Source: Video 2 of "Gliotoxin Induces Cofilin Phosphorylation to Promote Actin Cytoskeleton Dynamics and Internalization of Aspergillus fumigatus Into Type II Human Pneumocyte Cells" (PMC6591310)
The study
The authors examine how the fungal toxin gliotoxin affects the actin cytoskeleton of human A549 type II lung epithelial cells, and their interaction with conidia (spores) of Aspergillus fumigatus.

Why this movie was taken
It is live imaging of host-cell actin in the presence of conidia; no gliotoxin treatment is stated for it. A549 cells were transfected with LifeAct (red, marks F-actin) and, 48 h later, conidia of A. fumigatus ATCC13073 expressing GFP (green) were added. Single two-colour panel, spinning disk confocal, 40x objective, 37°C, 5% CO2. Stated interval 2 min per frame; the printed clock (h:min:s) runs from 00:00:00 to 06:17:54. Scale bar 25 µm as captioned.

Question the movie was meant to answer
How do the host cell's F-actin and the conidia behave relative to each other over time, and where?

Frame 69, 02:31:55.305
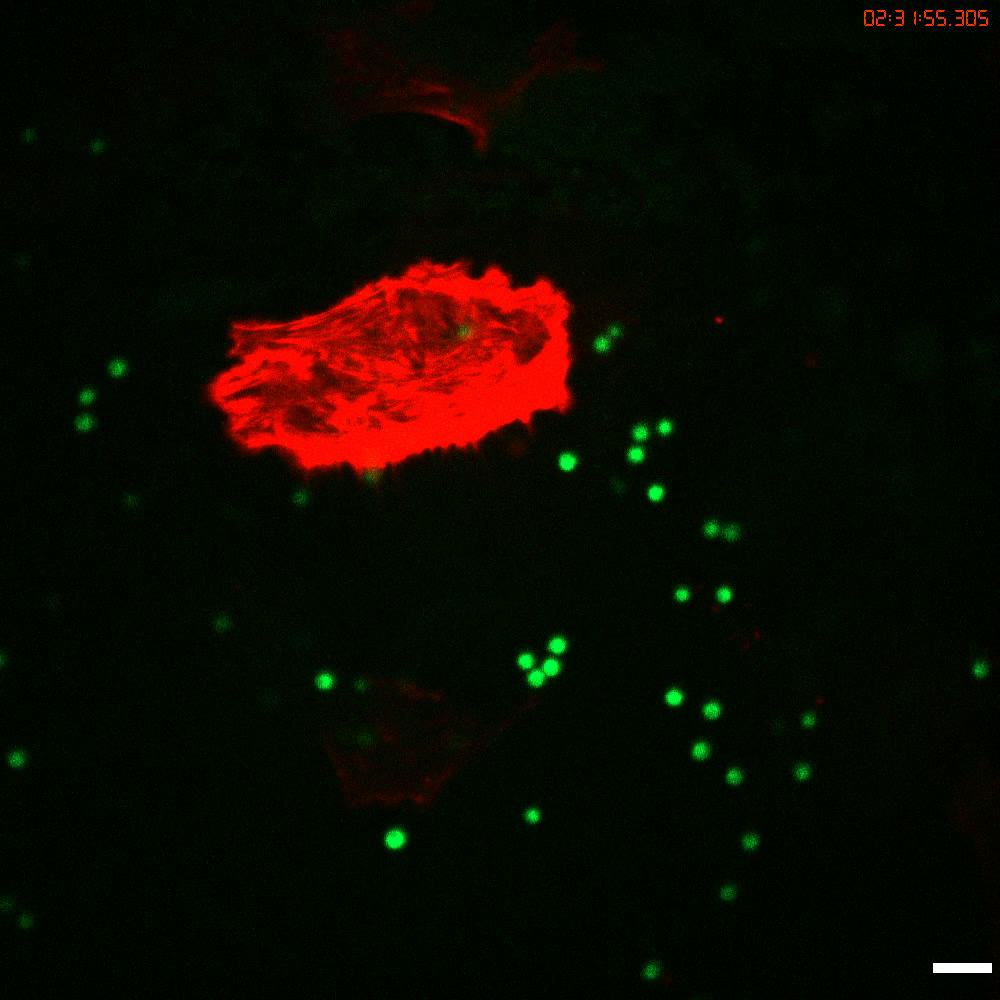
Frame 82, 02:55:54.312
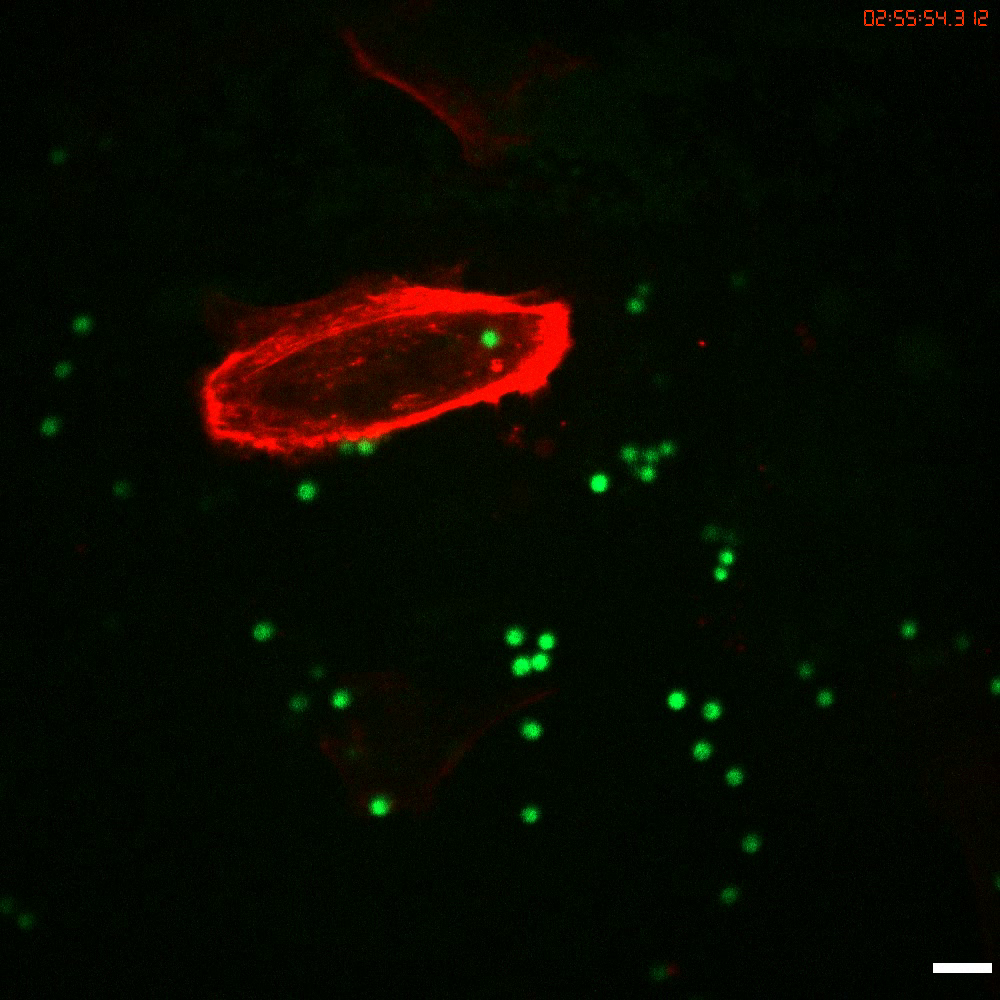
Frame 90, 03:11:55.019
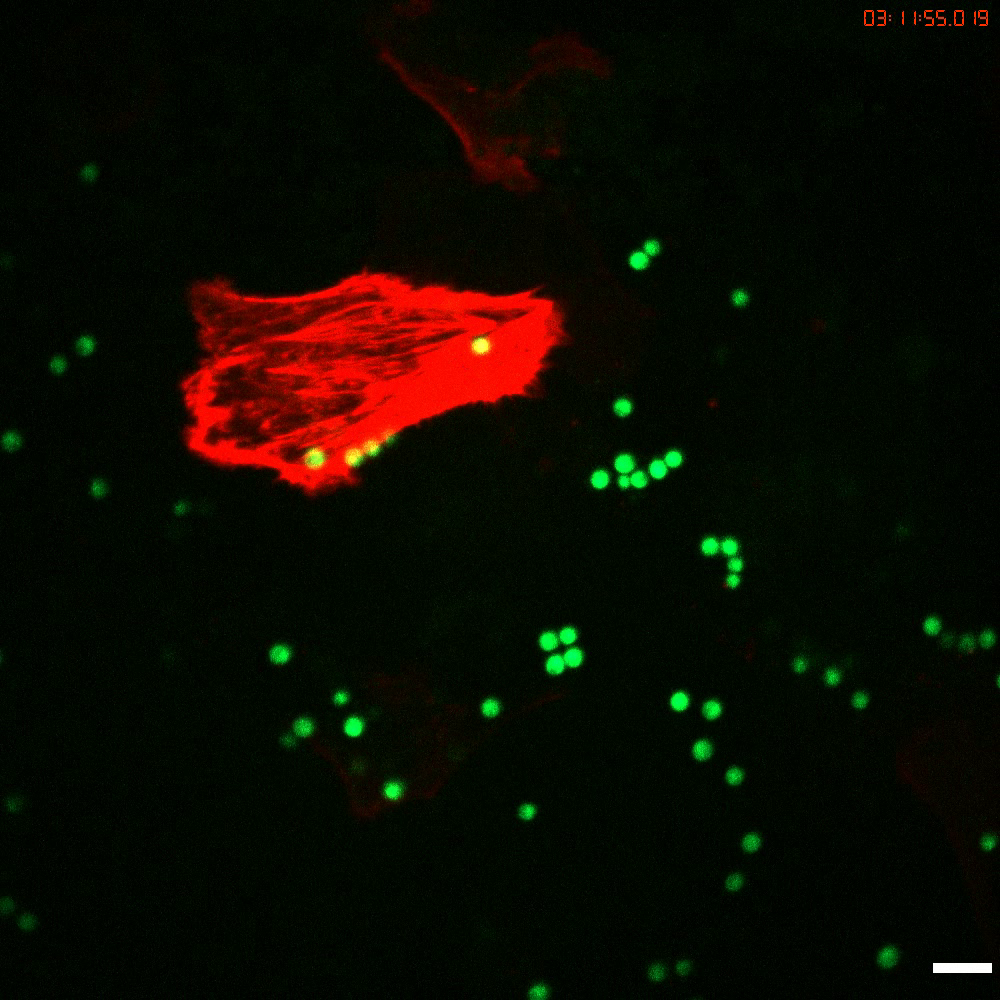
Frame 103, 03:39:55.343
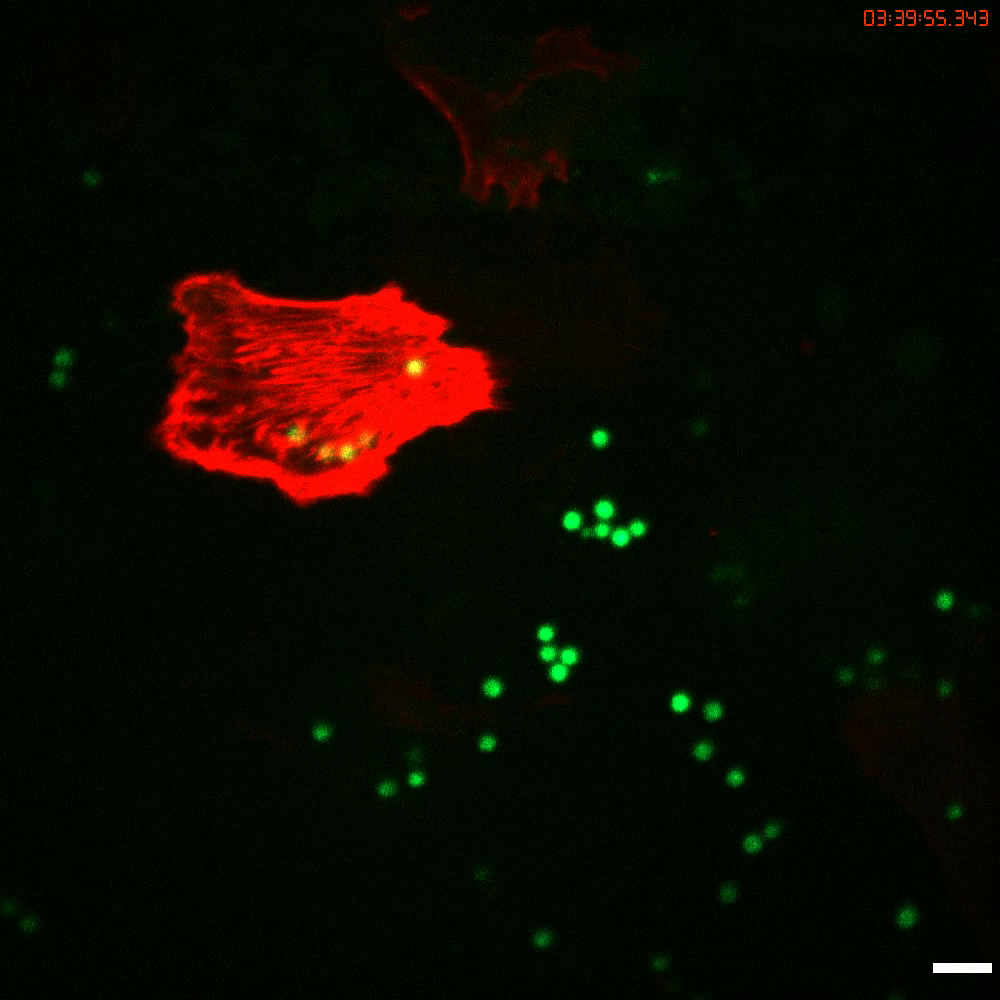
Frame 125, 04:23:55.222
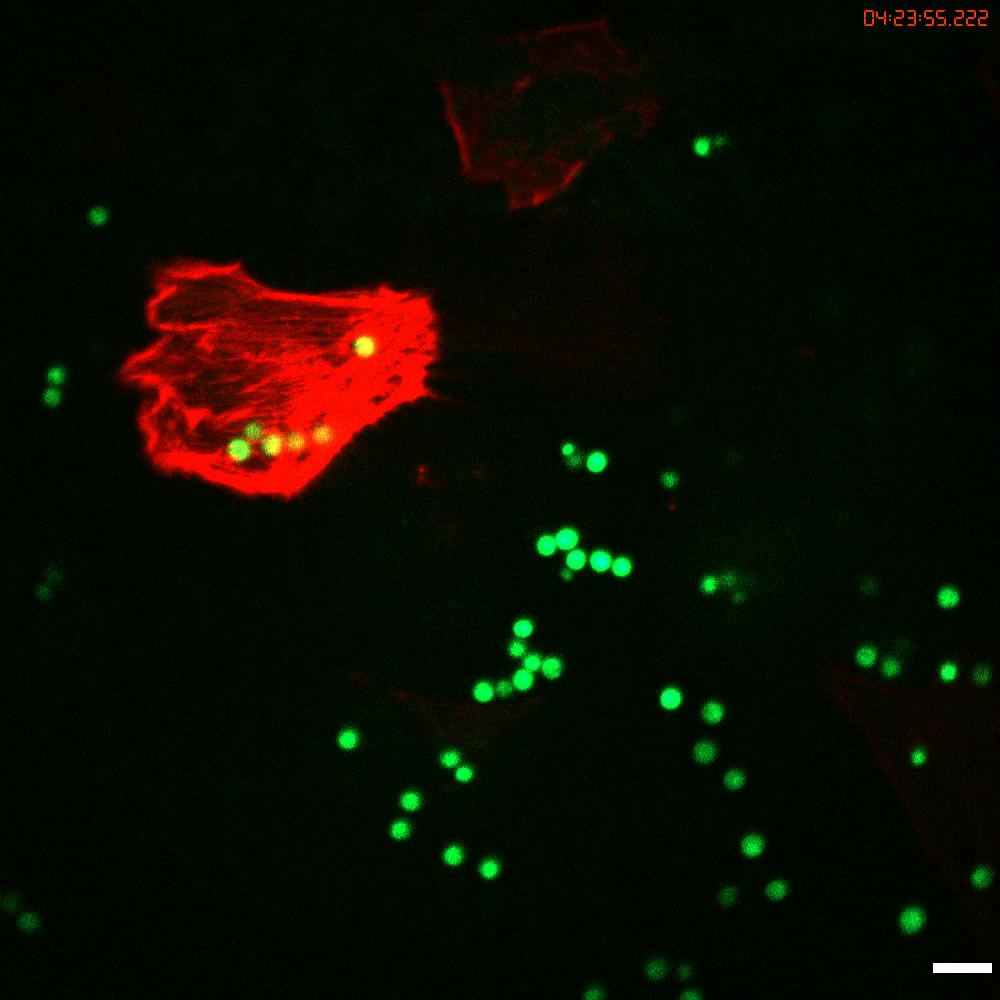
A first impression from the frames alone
One spreading margin takes in a row of spores together, into a shared actin-poor zone. Seen: at about 3:00-3:12 several conidia lie in a row along the margin. By 3:32-3:40 the margin has spread past them. At about 3:52-4:12 the row lies in a common actin-poor, web-like zone between a thick actin rim and the cell body, without a clear actin cup around each spore. Established: phagocytosis is usually described as one cup per particle, whereas ruffles and macropinocytic folds can take in material in bulk. Inference: one lamella or fold may have closed over or under the group, leaving the spores in a shared pocket or in neighbouring compartments. This differs from the single-spore ring seen earlier on the corner conidium, so one cell may use two modes of capture.

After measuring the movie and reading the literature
A row of fungal spores enters in steps
In one lung cell, four mould spores lined up on the edge passed inside in at least three steps over about 16 to 24 minutes, the first within its own actin ring, so joint swallowing of all four is not supported, although the last two went in together.

The decisive tests, a membrane marker, depth and an outside-only stain, cannot be run on this movie, so whether spores share a compartment, or are truly inside, is untested.

What can be tested is timing. Four spores line the lower edge of one actin-marked lung cell, and all four end up behind a thick actin rim. The edge does advance past them, as the first reader said. But they do not pass together. The lead spore crosses the actin outline by 3:03:53, the second by 3:17:53, and the last two by 3:27:53. That order holds at three of four edge thresholds; the fourth, too strict, gives no outline. Timed more strictly, the lead spore crosses at 3:11:55, so the spread is 16 to 24 minutes. The last two cannot be told apart in time.

The claim of no individual cup fails for one of four spores. At 3:09:54 the lead spore sits in a closed actin ring, complete in the next frame too, where random places in the cell almost never score so high. For the other three, scattered scores are near chance. That absence says little: a LifeAct study of the same cell type saw rings on about 9% of spores and none in its strongly fluorescent cells.

The common dark zone is mixed. A bar of actin separates the first two spores in frames 118 and 121, but hardly any wall is seen in frames 112-116, and the last three lie in darker surroundings in higher planes. The pattern shifts with focus, and similar gaps occur where no spore lies. Focus jumps and saturation limit all of this. One fold for the last two or three spores is therefore not excluded.

In the paper's cofilin movie, grouped spores enter in parts, but two neighbours enter side by side.

The source paper cites 3:09:54 as an actin cap and 3:45:52 as a ring; both clocks belong to this episode. The first fits the lead spore. The second I could not reproduce: no spore scores as ringed there. Figure S2, showing both, was not available. The row is not discussed.

Verdict: joint capture of all four is not supported. Stepwise, ordinary single-spore uptake at one active margin fits best, at about 70%, from one event. The only addition to the paper is that timing, and shared entry at one protrusion is already known for Salmonella.

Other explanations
(1) One fold taking all four into one pocket: about 5%. For: the margin sweeps past all four, dark zone, little wall at f112-116. Against: A's earlier entry and own ring.
(2) One fold taking in B-D, or just C and D, after A: about 12%. For: C and D cross together, near-constant spacing, no convincing rings, dark zone around them in higher planes. Against: B is inside about 10 min before C and D; brighter material between B and C at f107. Not excluded.
(3) Spores over or beneath the lamella, not internalised: about 13%. For: single projected plane. Against: A has a closed ring, and A moves left with the cell from x=318 (f88) to about 140 (f180). In f130-180, 32 tracked outside spores had median net shift near zero, but individual shifts had a median of 20 px and reached 60 px, so they are not strictly still.
(4) The actin-poor web is a focus or saturation effect, or ordinary gaps behind a rim; compatible with the best explanation. Similar gaps lie along the same edge without spores and the pattern changes at f106-108.

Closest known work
Nearest: PMC6591310 (opened), same movie and minute: cap then ring on single conidia. Left as new: only the timed stepwise entry of a row, 1 event. 
PMC8198894 (opened): LifeAct A549, rings on 8.54% of conidia v 23.89% in controls, none in strongly fluorescent cells; no row uptake in passages read. 
PMC3406100 (opened): several Salmonella through one ruffle; precedent for shared-protrusion entry, but bacteria with injected effectors. 
PMC4542120 (opened in part): p-cofilin around swollen conidia, fixed cells. 
PMC2440385 (opened in part): TEM of conidia in membrane-bound vacuoles, no live actin. 
PMC8229978, PMC6375057, PMC7468521 (opened in part): epithelial phagosomes and Arp2/3-WIPF2; no group capture in passages returned.

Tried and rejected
Ring score: works on the earlier corner spore (f43-50) and A, near chance pooled, and blind in saturated planes such as f106. Edge threshold 180 unusable. First ring script returned nothing and was rerun. Wall profiles between spores vary with plane and saturation. Automatic tracks after about f132 swap C and D, so not used for them. Micrometres dropped. Searches for several particles in one phagosome gave no fungal-epithelial case. My first draft's statements that all four are separate pits, that C and D do not lie in the dark zone, and that outside spores stay put were too strong and are withdrawn.

